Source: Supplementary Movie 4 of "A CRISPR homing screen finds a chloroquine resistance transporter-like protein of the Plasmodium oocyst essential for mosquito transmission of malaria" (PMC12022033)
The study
The authors develop a CRISPR-based genetic screen for gene functions in the mosquito stages of the rodent malaria parasite Plasmodium berghei. They follow up one gene from it, PBANKA_0916000 (crtl), which encodes a putative membrane transporter, by making a clonal knockout line and filming its oocysts, the cysts that grow on the mosquito midgut.

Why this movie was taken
It is one of four short time lapses comparing wild-type and crtl-knockout oocysts at two ages. This one shows a live knockout oocyst in a dissected Anopheles stephensi midgut; its description says day 8 after infection, although its printed title says day 6. The image is a single greyscale view without a fluorescent marker visible; it appears to be transmitted light on a widefield microscope, but the exact contrast mode is not stated. Malaria pigment (hemozoin) granules are highly refractile and show as bright specks. There are 30 frames; the methods say oocysts were imaged over 30 s, so about 1 s per frame. No clock or scale bar is shown.

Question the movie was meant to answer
Where are the pigment granules in a crtl-knockout oocyst, and do they change position over tens of seconds?

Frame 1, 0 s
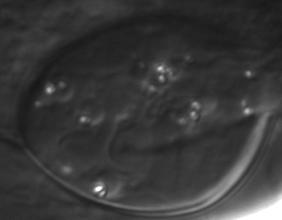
The system is a Plasmodium oocyst, the walled stage that grows after an ookinete crosses the mosquito midgut epithelium and settles beneath the basal lamina. Inside its capsule, one parasite cell enlarges and its nuclei divide repeatedly in a shared cytoplasm, which later subdivides and buds off sporozoites. The oocyst digests no haemoglobin. Its hemozoin is inherited: haem crystallised in the digestive vacuoles of the blood-stage female precursor, then passed on through the ookinete. Pigment therefore marks the fate of those old vacuoles. This parasite lacks crtl, a putative transporter whose name suggests kinship with the digestive-vacuole transporter CRT, so its loss might alter the compartment holding the crystals. The movie tests where they lie and whether they move.

This knockout oocyst looks intact, with a smooth boundary wherever it can be followed; its far end runs out of view. Its fairly uniform interior shows no sporozoite bundles, so it is probably still growing. Its refractile granules are spread out: two central clusters, smaller groups toward both ends and a very bright one close to the wall. Several sit in or beside small rounded outlines, possibly vacuoles, although refraction around a crystal could look similar. Faint curved contours may be internal membranes or large compartments. One frame cannot show whether the granules are free or held in place.

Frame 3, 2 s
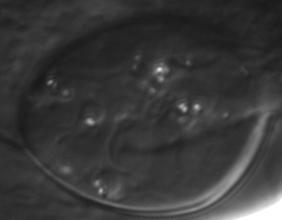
The pigment granules are mobile inside this oocyst: within two seconds they rearrange within their groups while the wall and the curved internal contours hold still, so tissue drift cannot explain it. In the lower central cluster, a stacked pair gives way to two bright spots side by side. The brilliant granule by the wall dims to two modest spots, as expected if refractile crystals tumble or shift in depth. At one end the paired granules smear and fade, probably through fast motion or leaving focus.

The moves share no direction and most granules stay in their own neighbourhoods, which suggests jostling in small fluid-filled pockets rather than streaming or directed transport. Blood-stage hemozoin tumbles similarly inside the digestive vacuole, so these crystals may still lie in vacuole-like compartments; whether thermal motion alone drives them is unclear. One blurred spot near the wall barely moves, so mobility is not uniform. Only the wild-type movies can show whether losing crtl matters.

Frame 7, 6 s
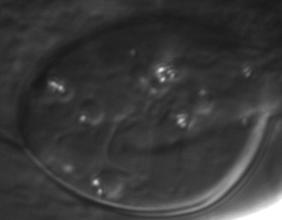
The granules keep shuffling without net direction, but some roam further than others. In the lower central cluster the side-by-side pair dims and separates: by 4 s one granule is left drifting alone and its partner is no longer seen. Below it, a compact bright clump appears where a third, dimmer granule had sat since the start, so this pigment has probably come into focus or turned, although the lost partner could have joined it. The upper cluster holds its position but opens into several distinct spots, so it is probably several crystals packed together, loosely enough to rearrange. Beside the rounded outline, a granule dims and brightens at its edge while the outline stays put, as expected of a crystal in a fixed vacuole.

Near the far end, a faint granule wanders back and forth, and a bright one shows beside the wall for only about a second, probably crossing the focal plane. My earlier picture of small pockets therefore fits the clusters better than these roaming granules, which may occupy larger compartments or the cytoplasm. The random, reversing paths favour thermal motion over motor transport, though one-second sampling makes identities uncertain.

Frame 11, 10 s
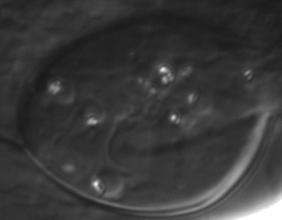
The pigment keeps moving at random, and this interval gives the clearest sign of confinement so far. The granule beside the central rounded outline crosses to the outline's edge within a second, a step of about 6% of the oocyst's visible length. It then falls back and dims, and later brightens partway across. It reverses while the outline stays put, as expected of a crystal bouncing inside a fluid-filled vacuole. The wall pair closes into one brilliant spot, then an elongated doublet, without leaving its place beside its outline. At the left end, the granules spread into two spots and regroup into a clump. These crystals therefore seem to share compartments without being glued together.

Other pigment moves by similar or smaller steps. In the last second, the wandering granule shifts inward by about 5% of that length and the lower central clump by about 3%, along different paths, so bulk flow is unlikely. A faint granule also appears beside the upper cluster and drifts nearer, having probably come into focus or left the cluster. The steady internal contours suggest that the oocyst's larger architecture is not flowing with the crystals.

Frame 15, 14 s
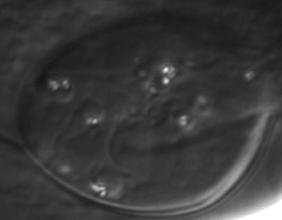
The crystals are still trapped near their earlier positions after 14 seconds of motion, so confinement is a better description than slow dispersal. The left-end pigment splits into two spots, regroups, and splits again without leaving its curved outline. The granule in the central rounded outline swings to the opposite edge, then returns and resolves into two spots, so that vacuole-like space probably holds at least two crystals. The wall pigment stays compact for about three seconds, then opens into several spots within one second, more than the pair I counted earlier.

The wandering granule drifts outward, turns back as a short bar, then moves out again and fades, as a tumbling elongated crystal would. The lower clump undoes its inward shift in one step, then stays put, so that shift was not sustained transport. A second far-end granule appears for just one second, probably crossing focus. The fluid around these crystals must be thin enough to permit such jumps, but active agitation is not excluded.

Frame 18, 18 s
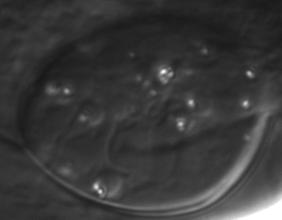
More of the oocyst's pigment lies outside the main clusters than earlier moments showed, and it is probably mobile in depth as well as sideways. A second bright granule comes into view near the far end at 17 s and stays through the next second, while a fainter one appears toward the upper wall. The brief flashes near the far end earlier were therefore probably resident crystals drifting through focus. The wandering granule, blurred until 16 s, jumps inward and sharpens within a second, then holds its place.

The clusters still rearrange within limits. The upper cluster's lower granule draws in, leaving a compact rosette. At 17 s the lower clump and a pale crescent form a nearly closed ring, suggesting crystals along the edge of a vacuole, though defocus can also make rings. The granule in the central outline dims and shifts to its opposite edge while the outline stays put. Neighbours move differently as the wall and internal contours hold still and stay equally sharp, so neither bulk flow nor a simple focus shift explains this.

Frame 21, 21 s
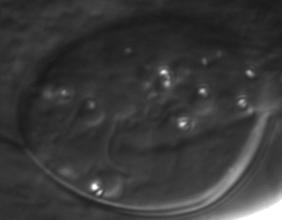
The pigment keeps shuffling within this oocyst, and one crystal now shows how large its vacuole probably is. In a second, the granule at the central rounded outline jumps away from the bright crescent to the opposite, dim side of the outline; it then slides toward the left-end group and swings back. The crescent stays put. A faint dark rim runs round the far side of these positions, so the crescent is probably only the bright side of a rounded, fluid-filled vacuole about a tenth of the oocyst's length across.

At the left end, the larger clump blurs and fades while its compact partner stays sharp and shifts, so crystals in one neighbourhood are probably moving through focus separately. The wandering granule shifts mostly in one jump away from the lower clump, then makes only small moves, whereas the lower clump swings inward as a doublet and returns. The upper rosette loosens and becomes a short curved chain, still in place, so its crystals probably share a compartment without being fused. A second spot appears beside the far-end granule, either from focus or separation. These uncoordinated moves still fit thermal motion within limits better than directed transport.

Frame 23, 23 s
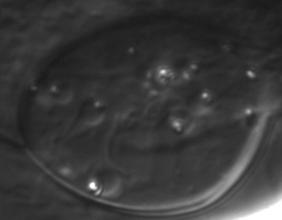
The crystals probably sit in rounded, fluid-filled vacuoles, and the repeated crescents now support that reading. They lie beside pigment at the wall, central outline, left end and lower clump, on the same side of each as the oocyst's own bright edge. Directional contrast would light only one side of a larger vacuole, though defocused crystals could add to this. Beside the fixed central crescent, the granule swings away, then back past its start. The lower clump draws inward as a doublet, leaving its crescent behind.

Two faint granules appear to travel from near the upper wall toward the rosette, mostly in one second, then nearly stop. They may share a compartment or a brief local current, or be different crystals entering focus. The far-end pair separates into two clear spots before one vanishes, favouring separate crystals. The wandering granule fades and returns almost in place, so it probably moved in depth or tumbled.

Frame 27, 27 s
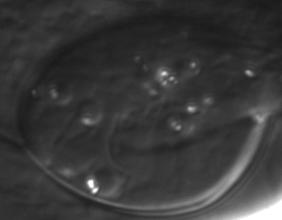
The crystal at the central crescent now traces out what is probably the inside of its vacuole. Over about three seconds it descends from well above the crescent, then swings sideways toward the left end, and by 27 s it lies against the lower rim while the crescent stays fixed. Following this boundary without crossing it supports a rounded, fluid-filled compartment that looks bright on one side only.

The "wandering granule" is probably more than one crystal. It slips inward and smears at 25 s; a compact spot then sits nearer the lower clump, and by 27 s a fainter spot shows close to its starting place. Some earlier jumps may therefore have been one crystal fading as another came into focus.

The wall pigment alternates between one spot and a pair. The lower clump swings inward again by 26 s, as a doublet, then starts back, while the crescent beside it stays behind. After 27 seconds this knockout's pigment remains scattered but locally mobile, though the movie alone cannot attribute either feature to losing crtl.

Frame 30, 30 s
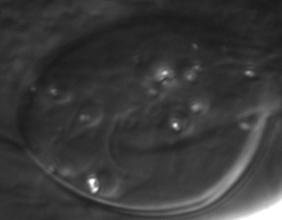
The crystals end the sequence still in motion and still held near their neighbours, as expected of pigment loose inside separate fluid-filled vacuoles. The "wandering granule" now resolves as at least two crystals: they dim, separate into two spots at 29 s, then merge into one brighter spot. They stay next to a pale crescent that has been there since the start, so they probably share a vacuole and are not free in the cytoplasm, as I once suggested. The pair near the rosette also reshapes, through a bent streak to two spots.

At the central crescent, the crystal swings away from the rim within a second, then returns partway as a doublet while the crescent stays fixed. The far-end granule nearly vanishes at 29 s and reappears in place, so it probably tumbled or left focus. A spot beside the far wall at 30 s may be newly in focus. Since the start, the rosette and some other crescents have crept by only about 1 to 2% of the oocyst's length while the wall held still.

Over 30 seconds, this knockout oocyst keeps its pigment scattered and mobile, without transport across the cell; whether that differs from wild type needs the companion movies.

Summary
Pigment in this crtl-knockout oocyst moves continually but locally. The oocyst inherits its hemozoin from the blood-stage female through the ookinete, so the crystals may mark compartments derived from old digestive vacuoles. At 0 s they lie in several separate groups, from the wall to the centre and both ends. Within 2 s they rearrange while the wall and internal contours stay still, ruling out simple tissue drift. By 6 s only one of the stacked central pair still shows, above a separate clump that has brightened, and the left-end and wall pigment has reshaped. At 18 s the main groups remain near their starting places, and other crystals have come into view. At 23 s one crystal lies well above its fixed crescent; by 30 s pigment is back beside it. In the central vacuole, about a tenth of the oocyst's length across, the pigment spreads over its range within one or two seconds and no further by 16 s, as expected of free motion in a closed space. Thermal motion is the simplest explanation, and the authors' caption also calls it Brownian, though active agitation is possible. The oocyst shows no visible growth, division or sporozoite formation in 30 s.

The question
Pigment in this knockout oocyst is scattered among separate sites: the central rosette and lower clump with the roaming crystals beside it, left end, central crescent, far end and wall, with faint granules between rosette and upper wall. It does change position over tens of seconds. The frames at 0, 6, 18, 23 and 30 s show clusters reshaping and crystals shifting within neighbourhoods, without transport across the oocyst. The movie answers both parts clearly for this oocyst in the visible plane.

The companion movies add a comparison. In a rough count after drift correction, 42% of bright spots here still have a match in place one second later and 21% after about 20 s. The values are 83% and 78% in the day-8 wild type, where most pigment stays put, 66% and 45% in the day-6 wild type, and 32% and 10% in the day-6 knockout. Mobility itself is therefore not unique to the mutant; what stands out is its extent and its persistence beyond day 6, if this oocyst is day 8. With one oocyst per condition, an uncertain day 6/day 8 label and one-second sampling, this is suggestive and does not prove that losing crtl is the cause.

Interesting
1. Pale crescents hold their places from second to second while nearby crystals move (6, 23, 30 s). They may be edges of enlarged vacuoles, as the authors' caption says, perhaps swollen by solute retention without the transporter. In blood-stage P. falciparum, some mutations in the related transporter PfCRT do enlarge the food vacuole, and osmotic swelling was proposed (PMC4588581). I am fairly confident of vacuoles, but swelling in this oocyst is a guess. Electron microscopy, membrane and pH dyes, and measured vacuole sizes in wild-type and complemented oocysts would test it.

2. Mobility is uneven. A blurred spot near the wall barely moves, and a far-end granule fades and sharpens almost in place, while the central and roaming crystals jump by about 5% of the oocyst's length in a second. The still ones could be immobilised crystals, crystals in tight vacuoles or, for the blurred spot, another refractile body. Confidence is high for the difference, low for the cause. Polarised light could identify hemozoin; fast three-dimensional tracking, with cooling or ATP depletion, could help separate thermal from active motion.

3. A large curved contour persists beside the pigment from 0 to 30 s without measurable movement. It might be a large vacuole, a membrane fold marking early cytoplasmic subdivision, or overlying midgut tissue. Confidence is low. Membrane and nuclear labels in optical sections, followed over days, would distinguish these.

